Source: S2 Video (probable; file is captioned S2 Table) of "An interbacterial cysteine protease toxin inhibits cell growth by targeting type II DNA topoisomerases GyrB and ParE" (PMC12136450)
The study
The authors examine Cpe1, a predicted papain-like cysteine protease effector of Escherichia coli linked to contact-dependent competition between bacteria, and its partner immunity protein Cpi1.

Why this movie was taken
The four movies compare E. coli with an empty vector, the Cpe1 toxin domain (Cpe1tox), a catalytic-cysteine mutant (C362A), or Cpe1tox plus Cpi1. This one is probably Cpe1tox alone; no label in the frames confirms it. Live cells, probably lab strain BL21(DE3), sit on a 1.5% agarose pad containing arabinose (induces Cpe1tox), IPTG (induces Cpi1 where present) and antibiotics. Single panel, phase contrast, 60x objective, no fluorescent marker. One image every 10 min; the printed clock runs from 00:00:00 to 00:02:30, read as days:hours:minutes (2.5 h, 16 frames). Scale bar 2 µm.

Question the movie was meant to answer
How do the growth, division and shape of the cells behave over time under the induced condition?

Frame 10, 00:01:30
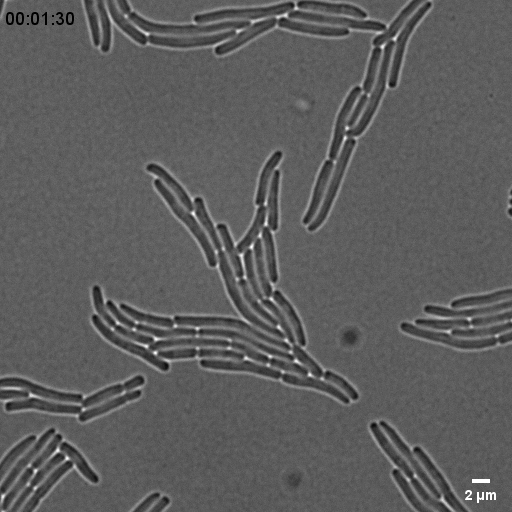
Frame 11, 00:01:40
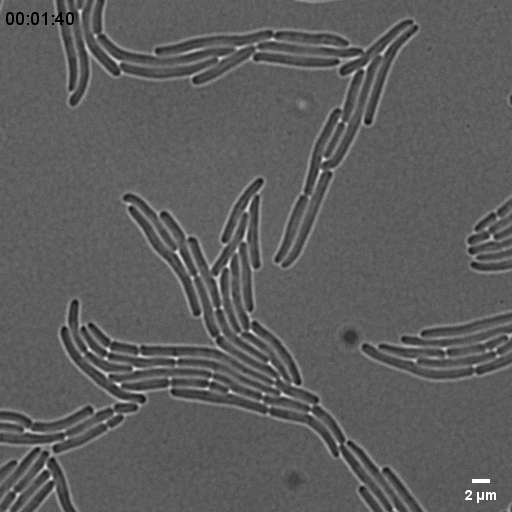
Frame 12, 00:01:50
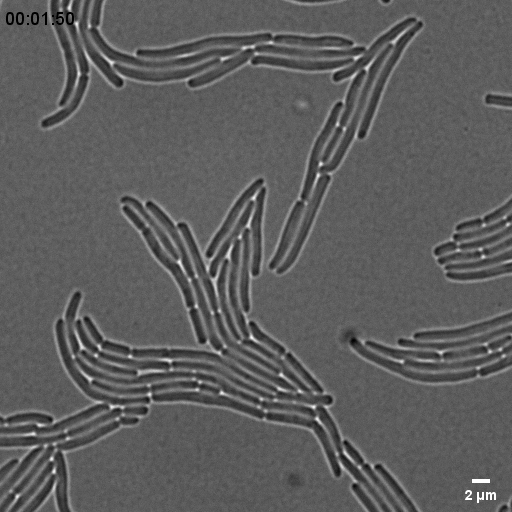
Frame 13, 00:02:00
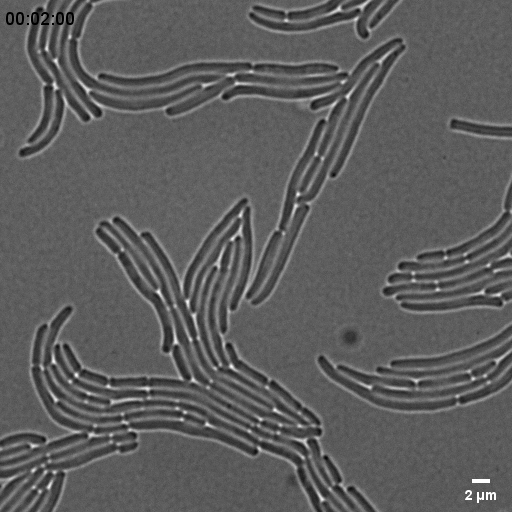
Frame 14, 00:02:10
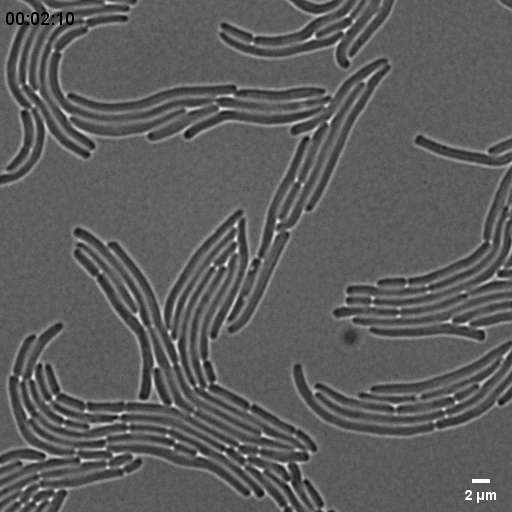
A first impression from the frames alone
Filaments cut off both ends in one interval but skip midcell. Seen: two filaments each gain two septa within 10 min, giving cells of about 3, 10 and 4 µm, then about 4, 9 and 4 µm. The longest stretch, containing midcell, is left undivided. Established: Min oscillation in long E. coli allows several permissive zones, and nucleoid occlusion vetoes septa over DNA. Inference: division capacity is intact at both ends while something, probably an unsegregated or entangled DNA mass, protects the middle. That resembles the classic chromosome-partition (topoisomerase-type) phenotype more than a direct attack on FtsZ, which should weaken all sites. Min zones at quarter positions alone could give similar spacing, so the skipped midcell is the informative part.

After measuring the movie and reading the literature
Two toxin-stretched bacteria divided only near their ends
Two very long E. coli cells making the Cpe1 toxin pinched off a short cell at each end and left the middle whole, while seven shorter toxin-treated cells in the same movie divided at or near the middle, so blocked DNA is possible but the cell's normal ruler for placing divisions explains it nearly as well.

The deciding tests could not be run: this movie has no DNA or division-ring marker, the controls have no filaments of equal length by eye, and there is no second Cpe1tox movie. What follows separates the septa, which are seen, from their cause, which is inferred.

Cpe1 cleaves GyrB and ParE, ATPase subunits of the enzymes that supercoil and untangle E. coli chromosomes. The movie is S2 Video, pixel for pixel.

Seen: one filament is a single 14.6 µm rod at 01:40 and about 18.2 µm at 01:50, with septa at 0.19 and 0.76. A second, 16.3 µm at 01:50, is about 19.3 µm at 02:00 with septa at 0.25 and 0.82. The middles, 10-11 µm long, have no septum. In the first, the upper septum deepens and the lower end cell moves off separately, so this is true division. Its middle grew to about 18.6 µm by 02:20 uncut. The second filament's right septum is crowded and less secure.

Also seen, and against a general block: seven other traced parents of about 9-14 µm divided at or near the middle, one as late as 02:10. A 12.8 µm cell was cut at its centre and then at both quarters within 10 min; an 11.3 µm cell did much the same. Shorter parents of 7.6 and 9.2 µm divided off-centre, and one rod grew from 9.6 to 14.8 µm without dividing. So 2 of 2 parents of 18 µm or more skipped midcell, in a hand-picked set where length and time are confounded.

The first reader took the skipped midcell as the sign of a DNA block. But in long cells a doubled Min pattern also inhibits the middle and frees the quarters (established knowledge). What favours DNA lies outside the movie: the paper's 3 h DAPI field shows, by eye, mostly single compact central nucleoids in elongated cells and several short DNA-free cells, some at filament tips. The authors report the unsegregated DNA and consider the division defect secondary, but describe no septum positions in the passages read. Their S8 Z-ring figure was not supplied.

A central unsegregated nucleoid blocking the Z-ring is already known. I place this as a new instance of a known behaviour: about 50% DNA block together with Min, 40% Min and length alone. New is only the placement and timing of septa in two live filaments. A DNA-labelled time-lapse, with equally long filaments released from a division inhibitor, would decide.

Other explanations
1. Min pattern and length alone, about 40%. Established knowledge: in long cells the Min oscillation doubles, inhibiting midcell and freeing the quarters, so no DNA block is needed. For: septa at 0.19-0.25 and 0.76-0.82, and midcell use up to about 14 µm against quarter use at 18 µm or more. Against: A's middle stayed uncut from 12.6 to 18.6 µm and another rod from 9.6 to 14.8 µm, lengths at which other cells divided, so length alone does not predict division; DAPI shows single central nucleoids at 3 h. Both mechanisms may act together; this movie cannot separate them.

2. Direct attack on the division machinery, under 5%. FtsZ was crosslinked to Cpe1 but not cleaved, and septa still form late in the movie. The paper does state that Z-rings fail to form, and S8 Fig could not be checked.

3. Artefact from overlap of neighbours, about 3% for A and 10% for B's right septum. A's upper septum deepens and its lower end cell moves separately.

4. Two successive divisions inside one 10 min interval: likely for A, whose septa differ in depth at 01:50. This limits 'together' to 'within one frame'; it does not explain the skipped midcell.

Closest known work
Nearest paper opened: PMC4396457 (passages), a review stating that a replication-inhibited, unsegregated nucleoid at midcell blocks the Z-ring independently of SlmA and SOS, citing Cambridge et al. 2014 (listed there as PMC3911132; not opened). Same: central DNA vetoes midcell division. Different: replication block rather than a protease toxin. Left as new: only the septum positions and timing in two live Cpe1tox filaments, with the DNA link untested.

PMC12136450 (source; passages): same toxin, elongation and unsegregated DNA; no septum map in the passages read.

Abstracts only, not opened: PMC4429545 (nucleoid occlusion and Min, general); PMC7479194 (Fic toxins modify GyrB and ParE); PMC9839882 (filamentation and asymmetric division under ciprofloxacin or cephalexin).

Older work on end-divisions and DNA-free cells after topoisomerase loss, and on size rules for septa in filaments, is recalled from memory and was not found by search; it is a lead, and could make this already known.

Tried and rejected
Automatic segmentation outlined background and merged neighbours, so it was dropped for hand-seeded centre-line tracing. An automatic peak finder also picked up phase mottling; its peaks were checked against the pictures. A's middle at 02:30 and parts of the right-hand filament were lost when the trace jumped to a neighbour. The top rod of the central stack, with a septum about 0.2 from its left end, was not counted because its right end is hidden. Reading nucleoids from phase contrast gave no usable signal. The length measurement in the controls did not run because the call limit was reached; control lengths are by eye. A full census of all septa, the test the first reader asked for, was not done.

